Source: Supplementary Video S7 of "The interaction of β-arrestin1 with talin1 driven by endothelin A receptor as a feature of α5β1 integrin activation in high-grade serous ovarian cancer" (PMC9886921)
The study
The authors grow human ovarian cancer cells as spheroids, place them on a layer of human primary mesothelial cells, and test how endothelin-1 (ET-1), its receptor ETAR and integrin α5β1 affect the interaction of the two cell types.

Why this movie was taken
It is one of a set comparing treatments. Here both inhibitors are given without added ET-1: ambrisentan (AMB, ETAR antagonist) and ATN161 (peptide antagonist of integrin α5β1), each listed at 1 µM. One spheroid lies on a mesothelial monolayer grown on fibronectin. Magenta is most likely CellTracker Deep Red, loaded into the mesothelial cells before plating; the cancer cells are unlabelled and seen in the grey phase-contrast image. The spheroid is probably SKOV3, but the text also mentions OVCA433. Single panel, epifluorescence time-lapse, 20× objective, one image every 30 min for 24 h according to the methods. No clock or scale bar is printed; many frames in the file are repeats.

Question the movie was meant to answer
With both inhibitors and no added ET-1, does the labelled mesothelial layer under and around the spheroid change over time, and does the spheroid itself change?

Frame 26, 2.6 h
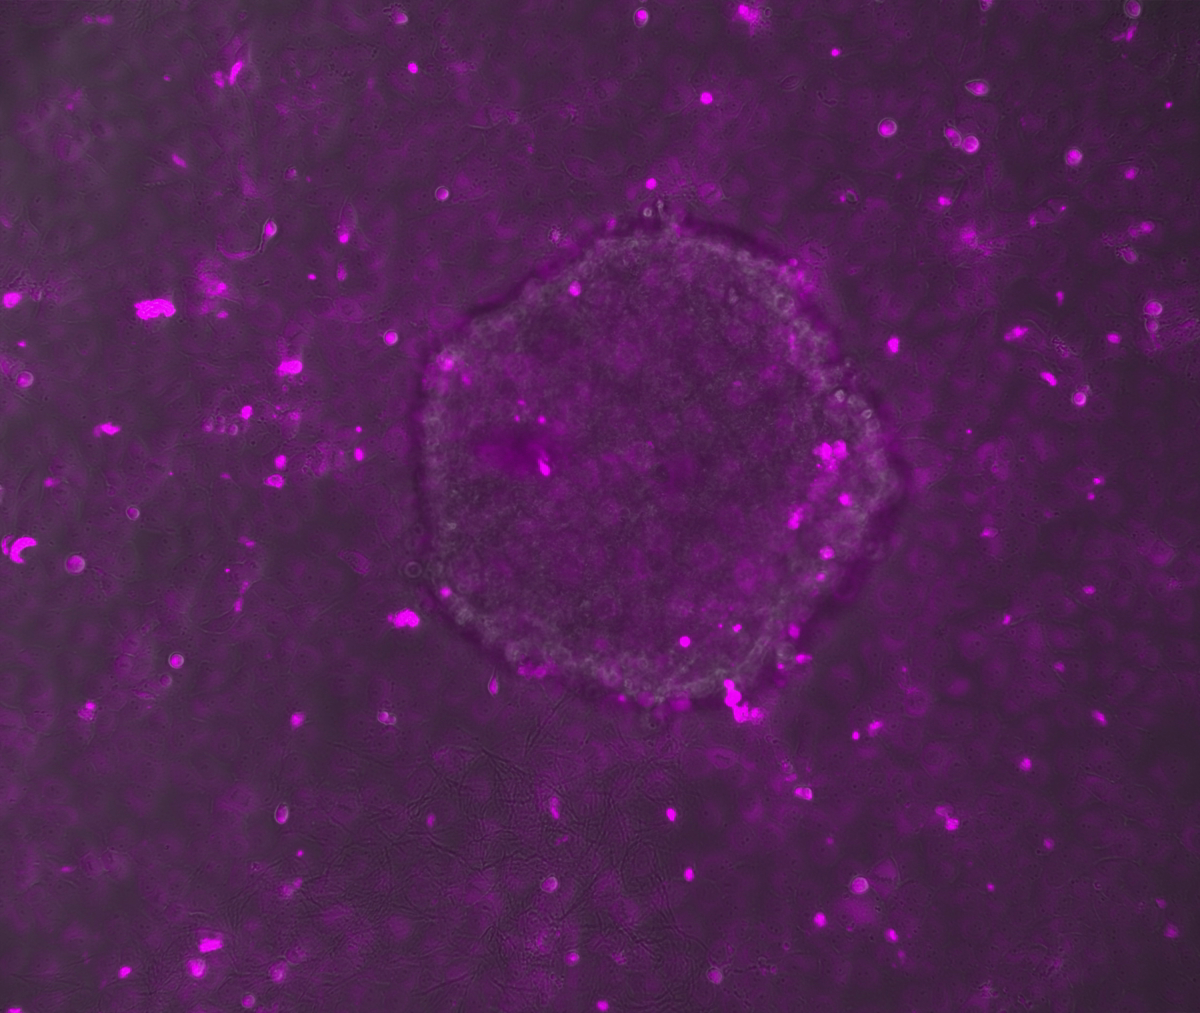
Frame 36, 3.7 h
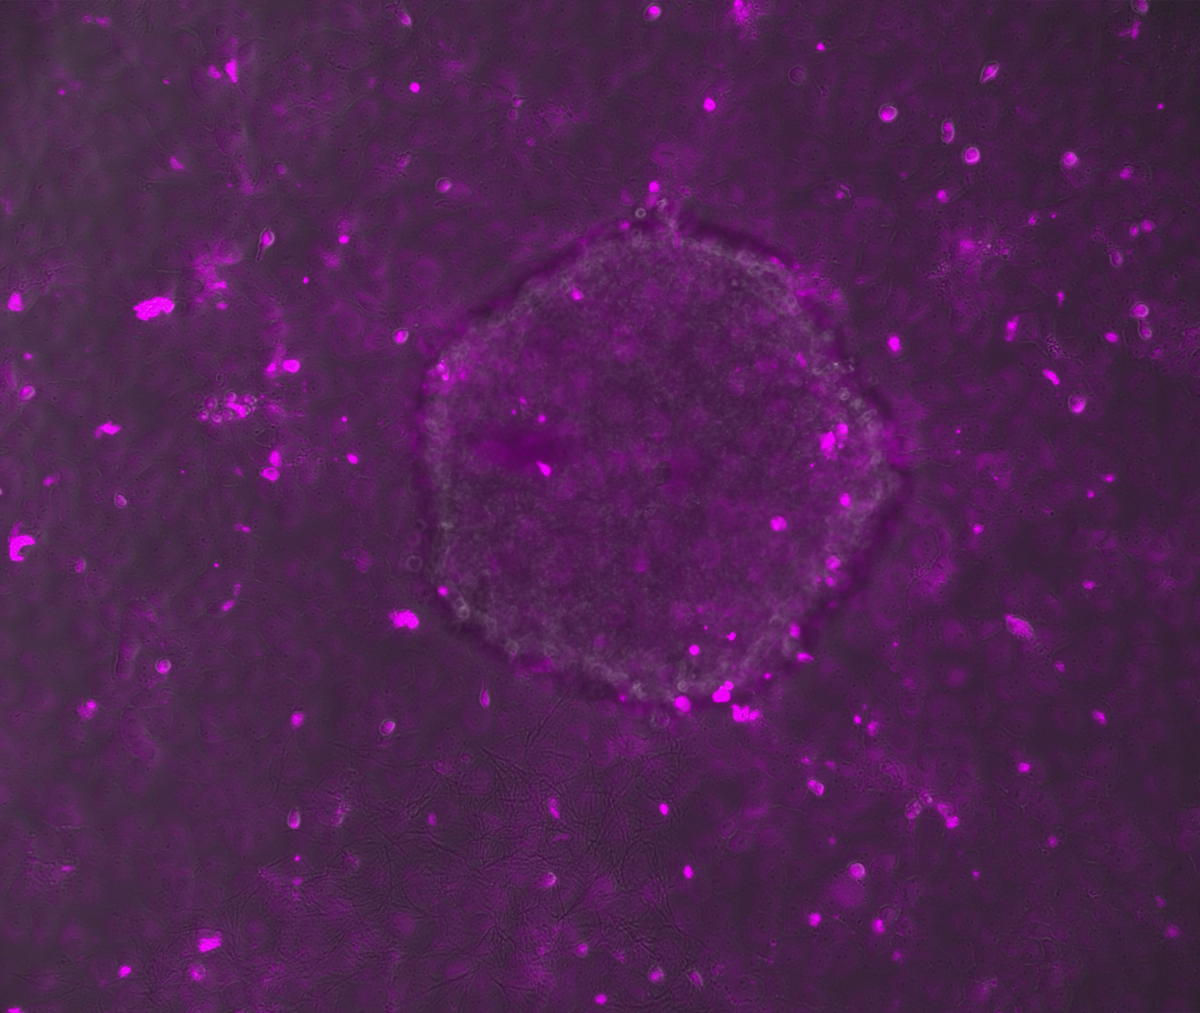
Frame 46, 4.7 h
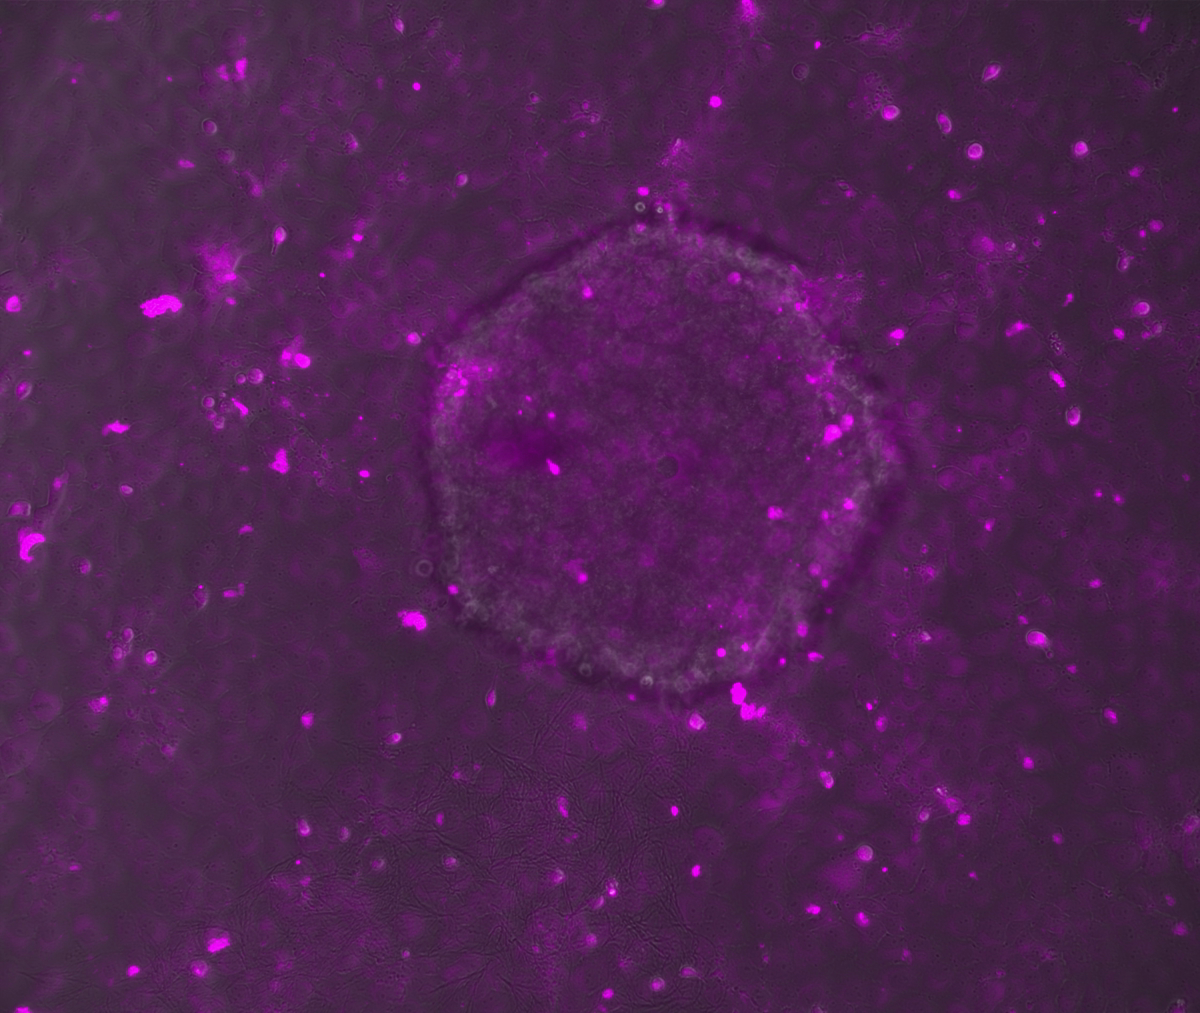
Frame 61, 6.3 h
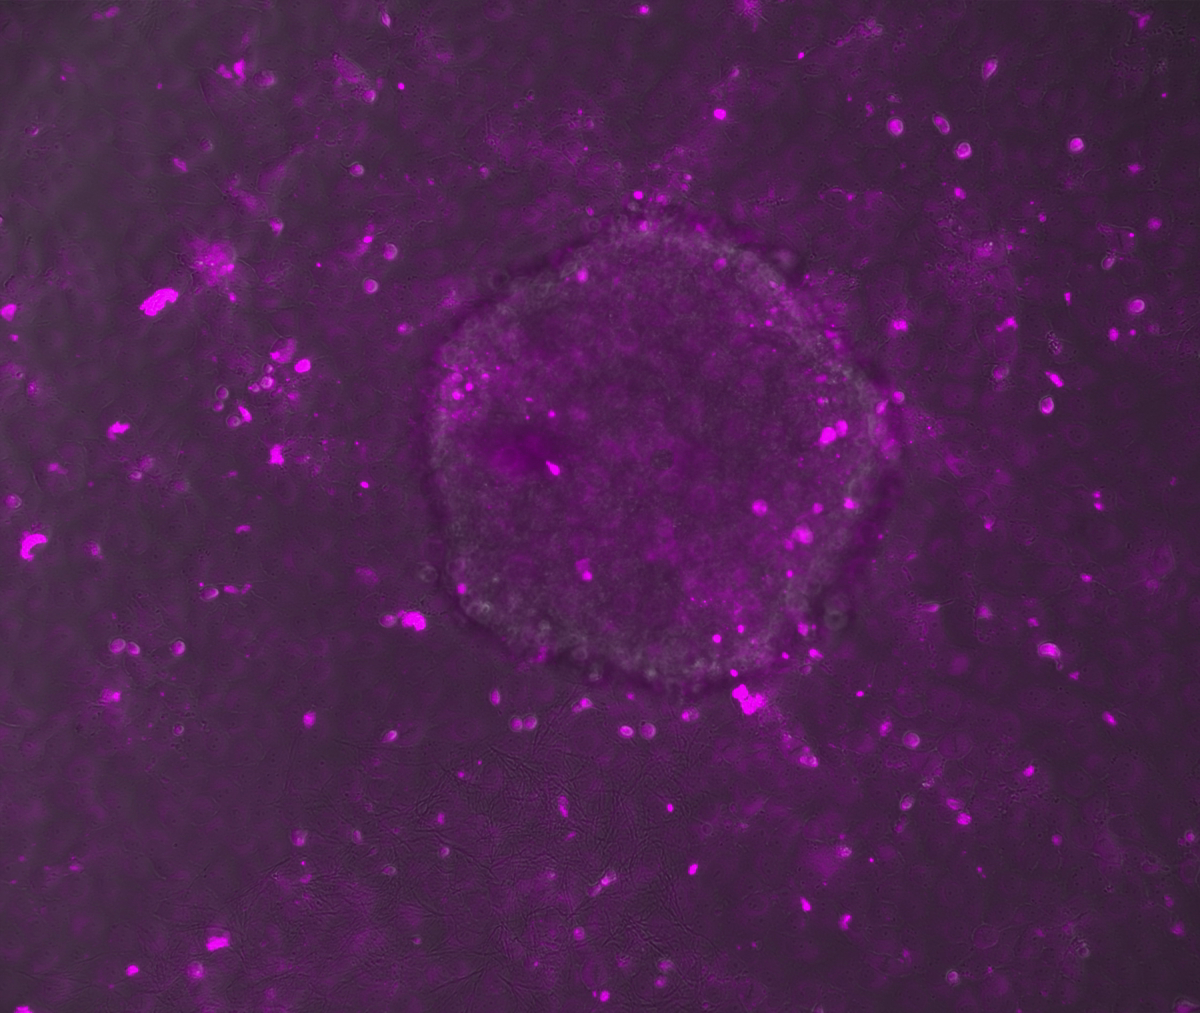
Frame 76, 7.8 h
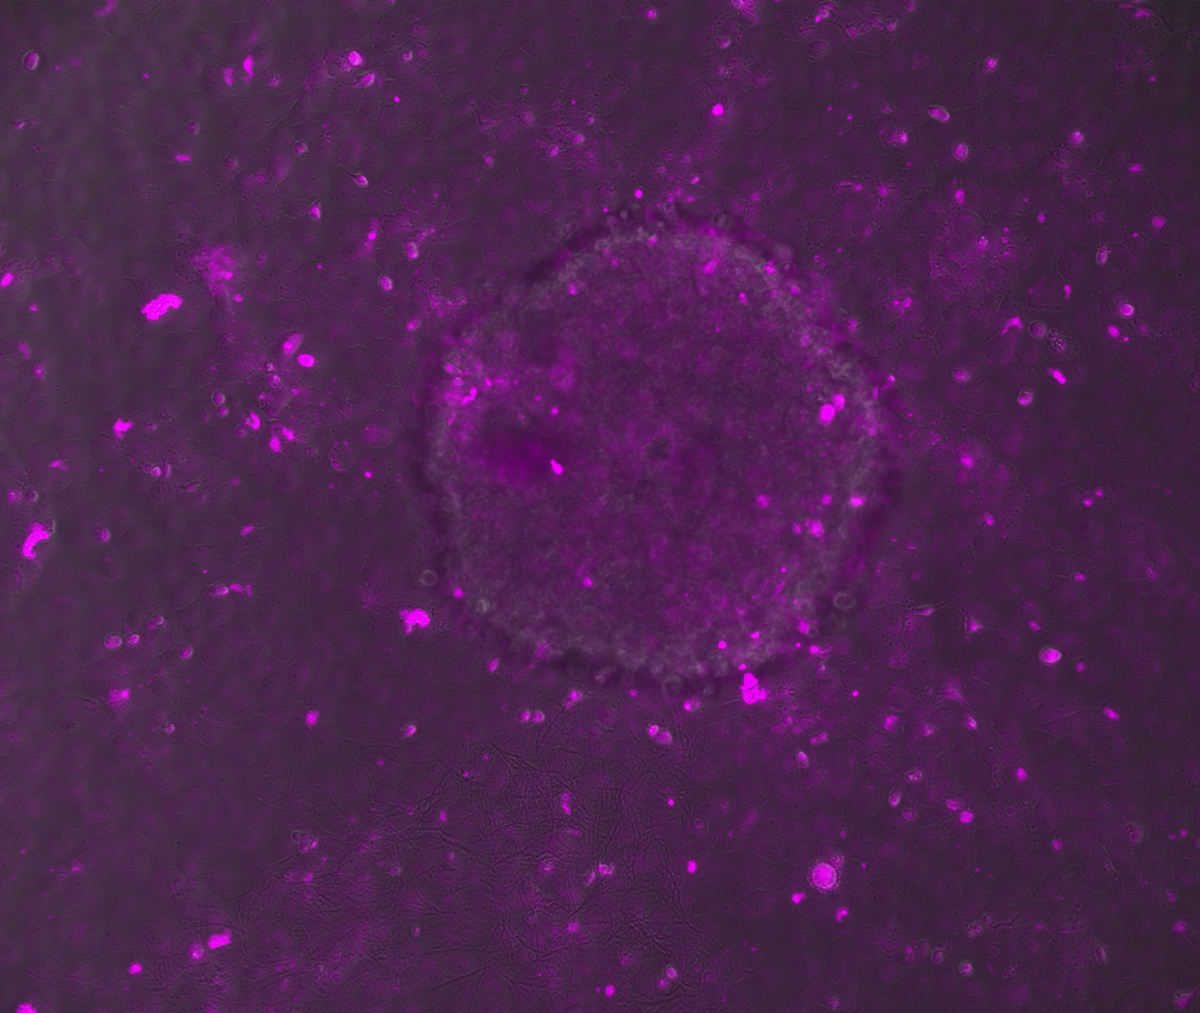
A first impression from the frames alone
The spheroid may be turning about a pivot near the dark mass, not only compacting. Followed by eye between contact-sheet frames, the large labelled body near the pointed flank and the short row of bodies below it shift toward the upper margin, much of it before about 10 h. The elongated body beside the dark mass hardly changes place. A body near the upper margin seems to move sideways toward the dark-mass side between about 6 and 11 h, and one in the lower interior later moves up and away from that side. Pure compaction should move bodies toward the centre, yet the large body starts above mid-height and still moves up. A slow in-plane rotation with one side held fits this better. It would change the notes' order of compaction first and sliding after 16 h, because a still dark mass could mark a pivot. The inference is that the spheroid keeps one local attachment although α5β1 and ETAR are targeted. Crawling of individual rim bodies is the main alternative.

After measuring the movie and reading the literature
Tumour ball turns slightly; no fixed anchor shown
One ball of ovarian cancer cells on a cell layer turned by about seven degrees in its first eight hours and later shrank and slid; no fixed anchor point could be shown, and the one comparable untreated ball also turned at first, but less and not lastingly.

What could not be tested comes first: no focal series, no adhesion image, one spheroid per treatment, and one control movie measured well enough to compare. The cause of the motion is therefore inferred.

The first reader proposed that the spheroid turns about a pivot near the dark mass, keeping an attachment despite both inhibitors. The early turn is real in this one spheroid; a fixed pivot is not shown.

The phase texture comes from the unlabelled cancer cells. Over 47 real time points it turns anticlockwise by 7.9 degrees by frame 78 (8 h) and stays near 5.4-7 degrees. The method recovers a synthetic 2 degree turn, subsets of the spheroid agree to frame 78, and the sheet turns only 0.6 degrees. The outline gives 6 degrees at frame 78 but nearly returns by frame 128, so how long the turn lasts is less sure. Compaction alone is insufficient early on.

Labelled bodies are a mixed witness. Of nine with clear predicted motion in frames 28-103, two follow the texture, three stay on the sheet and four move otherwise; one less mobile body matches exactly. As a group they turn in the same sense, weakly. The elongated body stays with the sheet, while after frame 103 the dark mass moves about 30 px up and 12 px right and leaves it behind.

The still point depends on reference and window. With fibrils, frames 28-103, it lies near the dark mass, which favours the pivot. In the other window or with the whole sheet it lies 55-105 px away, and after frame 103 it leaves the spheroid. A turn plus a shift always yields a still point, so this alone is no evidence of adhesion. The order is turning with some compaction first, then sliding with texture contraction; the outline itself does not shrink late.

The untreated S1 turned equally by frame 53 (4.0 degrees), off-centre, but turned back: over frames 28-103 it made 0.6 degrees against 5.4 here. ET-1 alone turned the other way; three movies gave untrusted angles. An early turn thus also occurs without inhibitors in the one comparable control, while its larger size here could be chance or treatment; one spheroid each cannot tell.

The paper shows and measures cleared area only. Turning of aggregates on a substrate is known in a cell-microgel system. Early shifting of a loosely seated spheroid is the likeliest account, at about one in two; tilt or roll remains open. The practical caution is that bodies seen inside the outline need not belong to the spheroid.

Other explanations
1. Local hold near the dark mass. FOR: fibril reference, f28-103, still point (460,537), within about 15 px of the mass; little motion there before f103. AGAINST: other window and reference put it 55-105 px away; the mass slides after f103. Any turn plus shift has a still point, so one point alone does not show adhesion. As an early transient hold about 0.1; as a lasting anchor below 0.03.
2. Pure compaction. FOR: texture scale about -12% by the end. AGAINST: coherent turn in every subset to f78. About 0.05 as sole cause.
3. Crawling of labelled bodies alone. FOR: only 2 of 9 testable bodies follow the texture. AGAINST: unlabelled texture and outline turn too. About 0.1 as sole cause of what the reader saw.
4. Stage or camera rotation. AGAINST: sheet -0.6 deg. Excluded for most of the turn.
5. Out-of-plane roll, sheet traction or medium flow. Not testable in one plane; about 0.25.

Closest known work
Nearest opened: PMC13248798 (keyword passages): cell-microgel aggregates on a substrate translate and rotate, driven by adhesion and contractility of migrating cells. Same: an aggregate turns while shifting on a substrate. Different: microgels during assembly, no mesothelium or inhibitors. PMC12110144 (keyword passages): time-lapse mesothelial clearance including OVCAR8 spheroids; same kind of assay, shape change reported, no rotation among the hits. Not opened, abstract opening only: PMC9943890 (rotating T84 colonies), PMC4686989 (model of coherent rotation). Left as new: only the measured small turn of one ovarian spheroid on mesothelium; no such report was found in five title-and-abstract searches.

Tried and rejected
Cumulative tracking of single background patches: patches disagree by tens of px. Direct fibril matching to the first frame: fails late, correlation about 0.3. Rotation from labelled bodies alone: same sense, weak. Late outline rotation: unusable. First batch on other movies returned nothing, rerun at half resolution. Cumulative angles in S3, S5, S8: not trusted.

